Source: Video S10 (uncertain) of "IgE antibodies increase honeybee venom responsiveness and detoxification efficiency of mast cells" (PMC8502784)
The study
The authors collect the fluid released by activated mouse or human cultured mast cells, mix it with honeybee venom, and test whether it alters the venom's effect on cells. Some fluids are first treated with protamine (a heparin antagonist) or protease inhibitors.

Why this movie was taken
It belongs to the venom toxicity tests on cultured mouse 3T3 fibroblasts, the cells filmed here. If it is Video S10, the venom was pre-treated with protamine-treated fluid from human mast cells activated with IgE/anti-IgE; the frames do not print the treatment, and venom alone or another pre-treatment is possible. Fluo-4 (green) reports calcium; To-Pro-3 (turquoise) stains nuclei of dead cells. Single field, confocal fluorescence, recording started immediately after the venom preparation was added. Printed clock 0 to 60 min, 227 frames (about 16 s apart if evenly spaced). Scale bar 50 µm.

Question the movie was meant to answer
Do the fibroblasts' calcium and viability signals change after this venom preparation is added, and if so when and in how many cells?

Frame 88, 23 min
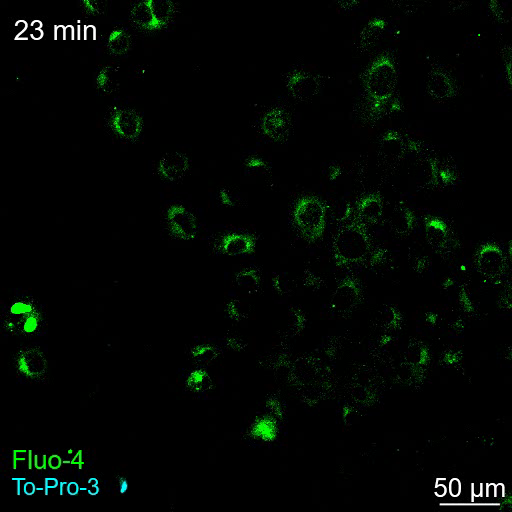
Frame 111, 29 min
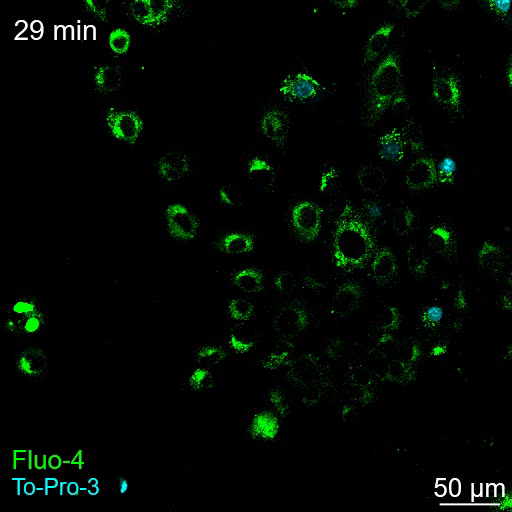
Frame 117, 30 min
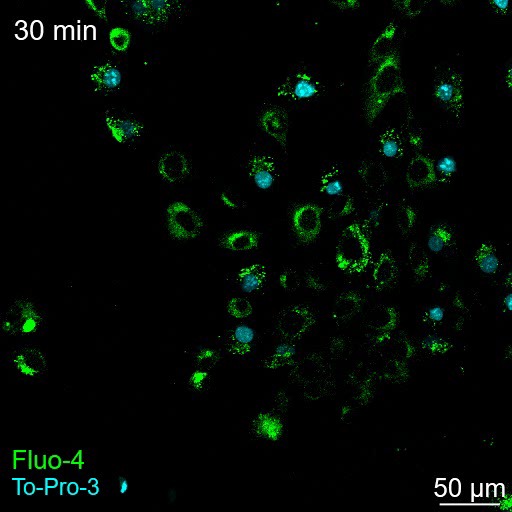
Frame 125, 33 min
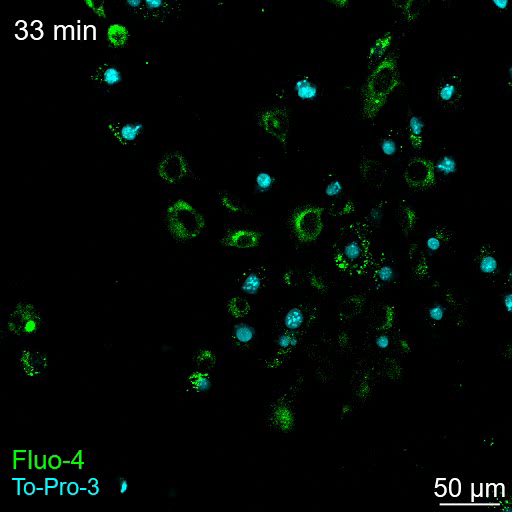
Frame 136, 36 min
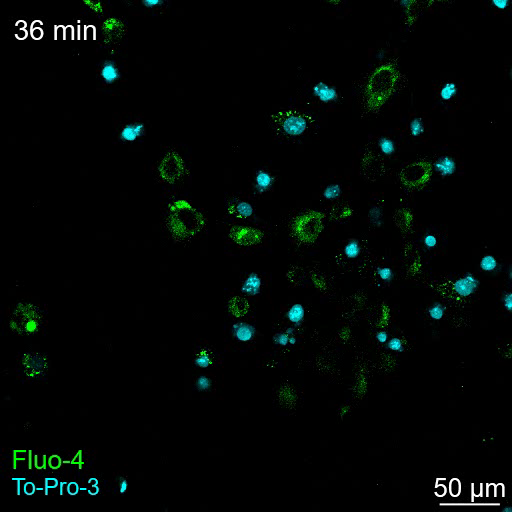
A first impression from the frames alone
A long quiet period ends in a near-synchronous calcium rise, and a burst of membrane breaches follows within about 2 minutes. Seen: for about 26 minutes Fluo-4 only fades and no fibroblast nucleus stains. Around frames 98-104 many separated cells brighten without a travelling front, and stained nuclei go from about 6 to about 18 between frames 111 and 117. Known: active melittin usually raises calcium within seconds to minutes. Inference: cells with independent slow damage should spread out in time, so the synchrony suggests a shared trigger. Candidates are free toxin crossing an aggregation or binding threshold, toxin released from a carrier such as heparin as the carrier is consumed, build-up of phospholipase A2 products, or late mixing of the added drop. A lag followed by a burst is also what positive feedback would give, if lysed cells release more lytic lipid. That is weakened because the calcium rise comes before the first breaches.

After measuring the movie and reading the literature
Venom-treated cells respond together after long delay
In one field of fibroblasts given bee venom, nothing happened for a long time, then calcium rose in roughly half to three quarters of the cells, most within 2-3 minutes on the printed clock, and their membranes failed one by one afterwards; the cause is untested, with late arrival of the venom the likeliest, and the printed clock probably overstates the delay (about 28 minutes against about 18 in the paper's own graph).

The cause cannot be tested here: there is one field, no replicate of its treatment, no venom tracer and no mixing control.

What is seen is solid in outline. For about 95 frames the fibroblasts mostly dim, and 0 of 50 nuclei stain before frame 106. Calcium then rises in 37 of 50 cell windows, median frame 104, interquartile range four frames, with no gradient across the field. A stricter detector finds 26 of 48 risers, 22 of them in one 13-frame window, against 3 of 38 scattered risers in the protected movie sm11. With non-overlapping windows 14 of 22 or 23 of 39 rise, and the timing stays clustered in most settings, though fewer cells qualify as the threshold is raised. Calcium precedes dye entry in 30 of 30 windows showing both. Breach begins abruptly at frame 108 but is staggered: 13 of 50 nuclei by frame 116, half by 126, the last at 223. The first reader's synchrony therefore holds for calcium, not for death.

The field is the top row of Fig. 6A, labelled untreated venom, not the protamine movie, although the Video S8 legend names non-stimulated mast-cell supernatant. That weakens heparin release as a cause. At the same nominal dose sm6 and sm12 die at once, with spatial gradients. Fig. S4B shows 3 dead and 38 live at 10 µg/ml and 39 of 39 dead at 20. No mixing step is stated. I infer that venom arrived late and crossed a steep threshold, as the diffusion pattern in PMC6797111 makes plausible. Against this, the field shows no gradient, so arrival from above must be assumed, and the compared movies used other preparations. Slow accumulation in the cells remains possible. Feedback from lysed cells is unlikely but not excluded: at a 50% threshold only half the calcium onsets precede the first breach.

The length of the lag is uncertain. Fig. 6B plots this field's death curve rising at about 18 minutes; the printed clock and Fig. 6A say 28-30. My curve matches the plotted one at a time scale of 0.63, not 1.0, and the dip in sm12 agrees (17.0 against about 17.1 minutes); sm13 agrees less sharply. Fig. 6D reports 34 dead nuclei where the last frames of sm13 show 15. The clip probably covers about 38 minutes.

The paper plots the death lag but, in the passages read, does not discuss it or quantify calcium. The observation is real, one field wide, and most likely about delivery.

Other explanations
Intrinsic slow accumulation of bound melittin or PLA2 products to a common threshold (about 25%). For: clustered calcium onset, no gradient. Against: no lag in sm6 or sm12; published melittin acts in seconds to a minute (PMC6797111).
Carrier or partial toxin loss (about 12%). For: the S8 legend says supernatant of non-stimulated mast cells, Fig. 5C shows such supernatant lightens the melittin band somewhat, and 10% serum is in every well. Against: Fig. 6A says untreated; sm6, also non-activated supernatant, kills at once.
Positive feedback from lysed cells (about 5%). Against: 30 of 30 calcium before own dye entry, and most early onsets precede frame 108. For: at a 50% threshold only 4 of 8 or 8 of 16 onsets precede the first breach, breaches outside the field are unseen, and breach order shows borderline neighbour clustering (p 0.054).
Focus, gain or late disturbance (about 3%): no jolt or cut, and the same cells later stain.

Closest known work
PMC8502784 (source, opened): same data; plots the lag and death curve, not calcium timing.
PMC6797111 (opened, nearest outside paper): melittin 10-20 µg/ml on gastric and colorectal cells, damage within seconds to 1 min, periphery of clumps dies before the centre, attributed to diffusion. Same: delivery can set the timing of death. Different: no long lag, no calcium.
PMC5596576 (opened, passages): Yo-Pro uptake kinetics after melittin by plate reader, no single-cell calcium.
PMC6298785, PMC6658469 (openings only): uneven peptide absorption by bacteria; staged melittin action on model membranes.
Left as new: in one field, a clustered calcium onset (IQR 4 frames) followed by breach spread over more than 100 frames. Title and abstract searches (7) found no report of it, which is weak evidence of absence.

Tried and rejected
Travelling front in this field: no for calcium (p 0.98), not significant for breach (p 0.11, 0.24); the same breach test detects gradients in sm12 and sm6. Neighbour triggering: p 0.054, undecided. Gain or splice artefact: rejected. Printed clock agreeing with Fig. 6B: rejected. Protamine treatment: rejected by field match. A single burst within 2 minutes: rejected, 13 of 50 nuclei by frame 116. Folders other7 and other10 were present in /data but not opened by me within the five allowed, so not used.

